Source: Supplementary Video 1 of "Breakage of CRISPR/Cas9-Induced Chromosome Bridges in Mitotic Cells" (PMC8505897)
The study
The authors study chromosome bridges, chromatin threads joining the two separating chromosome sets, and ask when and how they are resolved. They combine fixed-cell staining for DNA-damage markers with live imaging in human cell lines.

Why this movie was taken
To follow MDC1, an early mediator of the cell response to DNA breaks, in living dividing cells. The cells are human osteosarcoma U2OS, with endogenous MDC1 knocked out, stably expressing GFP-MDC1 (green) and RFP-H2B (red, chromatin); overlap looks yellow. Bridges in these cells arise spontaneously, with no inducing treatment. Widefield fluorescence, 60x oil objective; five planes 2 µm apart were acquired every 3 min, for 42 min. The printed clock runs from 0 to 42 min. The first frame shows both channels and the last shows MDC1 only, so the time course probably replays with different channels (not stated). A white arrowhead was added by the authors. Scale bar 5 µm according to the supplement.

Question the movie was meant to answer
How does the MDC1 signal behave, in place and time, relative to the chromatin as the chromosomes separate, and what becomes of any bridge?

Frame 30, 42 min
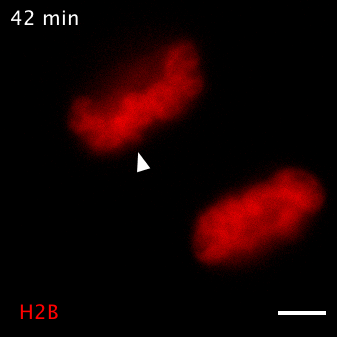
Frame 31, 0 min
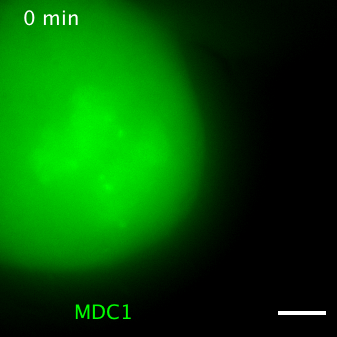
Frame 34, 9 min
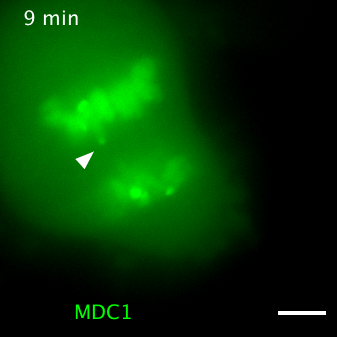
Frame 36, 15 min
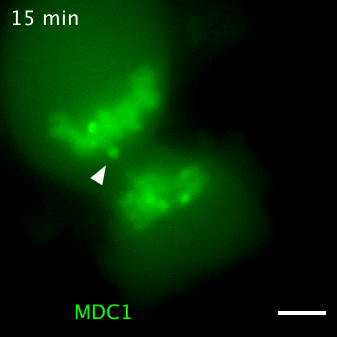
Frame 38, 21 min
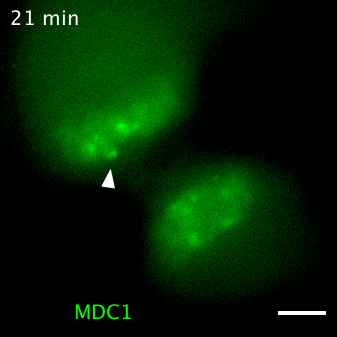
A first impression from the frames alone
MDC1 gathers at one freed arm tip after the two strands part, and before furrowing is evident. Frames: at 3 min two thin H2B strands almost meet and carry no distinct MDC1 focus. By 6 min their tips are over 2 µm apart and one has a weak MDC1 dot. The dot is compact at 9 min and about 1 µm wide at 15 min. The furrow is evident only at 12 min. Established: MDC1 binds γH2AX next to breaks and can do so in mitosis. Inference: the link parts under spindle pulling or by enzymatic action, leaving an end that is sensed within minutes, so damage signalling reports resolution instead of preceding it. An older lesion hidden by the early MDC1 haze, or ordinary long arms parting last, could look the same.

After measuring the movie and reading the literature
Damage marker gathers on a parted chromosome thread
In one dividing cancer cell, a damage-sensing protein appears at one of the two tips of a chromosome link within three minutes of the visible link parting, as the authors themselves show, but most of the cell's other bright spots sit where no link is seen, so the parting cannot be proved to be the cause.

When chromosomes separate, a chromatin thread sometimes still joins the two sets. Does the damage sensor MDC1 arrive before or after it gives way? This movie offers one link in one cell. It has no label for broken DNA or for ultrafine threads, so cause and mechanism are untested.

The sequence is real. At 3 min two thin H2B strands almost touch and neither tip has an MDC1 spot. A planted in-focus spot of half the later strength would have shown, though a strongly defocused one could hide. At 6 min the tips are 1.9-3.3 µm apart and one of the two carries a spot about 12 SD above noise. The furrow starts to dip at 9 min and is deep at 12 min, slightly earlier than the reader said. The arm shortens from about 1.5 to 0.1 µm by 21 min. Corrected for rising display gain, the spot strengthens only from 6 to 9 min.

Three measurements go against a simple causal reading. At 9 min 4 of 5 strong MDC1 spots, and at 15 min 6 of 7, are not at the link. A pole-facing spot with no visible link rises over the same minutes. And the sister tip stays unmarked, although a spot as strong would have been seen there unless far out of focus; in the paper's fixed cells 76.92% of γH2AX-positive discontinuous bridges have a focus at each end. For the reading, strong spots cover only 3-4% of the outline at 6-9 min, so chance alone rarely puts one at a given tip; but the authors chose this cell and tip.

Rupture of a spontaneous link followed by marking of one end remains the best account, at about 55%. An unrelated or older lesion is the main rival. Ruptured chromatids still tethered by ultrafine threads, reported in 3 of 43 unperturbed U2OS anaphases, are another. Pulling and enzymatic cutting cannot be told apart.

The source paper already contains the finding. Figure 4D shows this cell and these frames, and its legend and the video caption name an MDC1 focus at the end of a broken bridge. Its fixed-cell counts in another cell line support break-first marking better than this movie can. What remains, the explicit order and the one-sided mark in one cell, is a caution rather than a discovery.

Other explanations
(1) An older or unrelated lesion at this tip becoming visible as the haze clears or focus changes, or a general anaphase rise in MDC1 (about 25%). For: 4 of 5 strong spots at 9 min are not at the link; one unlinked spot rises in parallel; chromatin/cytosol MDC1 in the arrowed set rises 1.26 to 1.50 from 3 to 6 min; spots exist at 0 min; the sister tip is unmarked. Against: an in-focus spot above half the 6-min strength is excluded at 3 min, but a strongly defocused one is not.
(2) Chromatid rupture with an ultrafine thread still joining the ends (about 15%). For: PMC5813243 reports PICH-tethered ruptured chromatids in 3 of 43 unperturbed U2OS anaphases, and γH2AX at chromatin termini in HeLa with reduced 53BP1; H2B cannot show such threads. Against: the arm shortens, though a thread could stretch; symmetric rupture also predicts two marked ends. If true, the mark would precede final resolution.
(3) Ordinary long arms parting last (about 4%). For: weak edge spots on the same set, DoG 13.3 and 9.6 at 6 min, the first stronger than the arrowed tip then. Against: by 9-12 min the arrowed tip far exceeds them.
(4) Display or focus artefact alone (about 1%). Gain explains the apparent growth after 9 min, not a compact spot that follows the tip.

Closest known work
Nearest: PMC8505897 (source; opened): same cell, same tip, same reading, with fixed-cell counts and STRIDE. Left over: measured order and furrow timing in this 1 cell, the unmarked sister tip and the unlinked spots; none amounts to a new finding.
PMC5813243 (opened): ruptured chromatid ends tethered by ultrafine threads, including unperturbed U2OS; γH2AX at tips in HeLa with reduced 53BP1. Damage precedes bridge breakage; no MDC1 time course in the parts read.
PMC3408406 (opened): GFP-MDC1 recruitment times in irradiated U2OS; no bridges.
PMC9288427 (opened by keyword): GFP-MDC1 foci on irradiated mitotic chromosomes in the same kind of U2OS line, nocodazole-arrested; not anaphase bridges.
PMC2928297 (opened by keyword): laser damage to anaphase chromosome tips disturbs cytokinesis; no natural bridge.
PMC4718638 (opened by keyword; abstract and title): bridges rarely break in anaphase, an opposing view; no MDC1 result found.
PMC6226235 (opened by keyword; review): breakage of recombination-derived ultrafine bridges causes damage.
PMC10509460 (opened by keyword; nothing relevant returned).

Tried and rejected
My first draft said that the sister set was too blurred at 6-9 min to judge its tip. Set-wide H2B edge sharpness is no worse than in the arrowed set (5.5 against 5.0 at 6 min, 5.4 against 5.1 at 9 min), and a planted spot would show, so I withdraw that excuse; local defocus at the tip alone remains possible.
Automatic arm-tip census: failed, missing even the arrowed tip after 3 min; replaced by outline share and a count of strong spots.
Growth to 15 min as continued recruitment: rejected after gain correction.
Gaussian width at 6 min: fit drifted.
Pre-existing spot at 3 min: not found; the injection test covers focus up to moderate blur only.
Spots at 0 min: could not be linked to this tip at 3-min sampling.

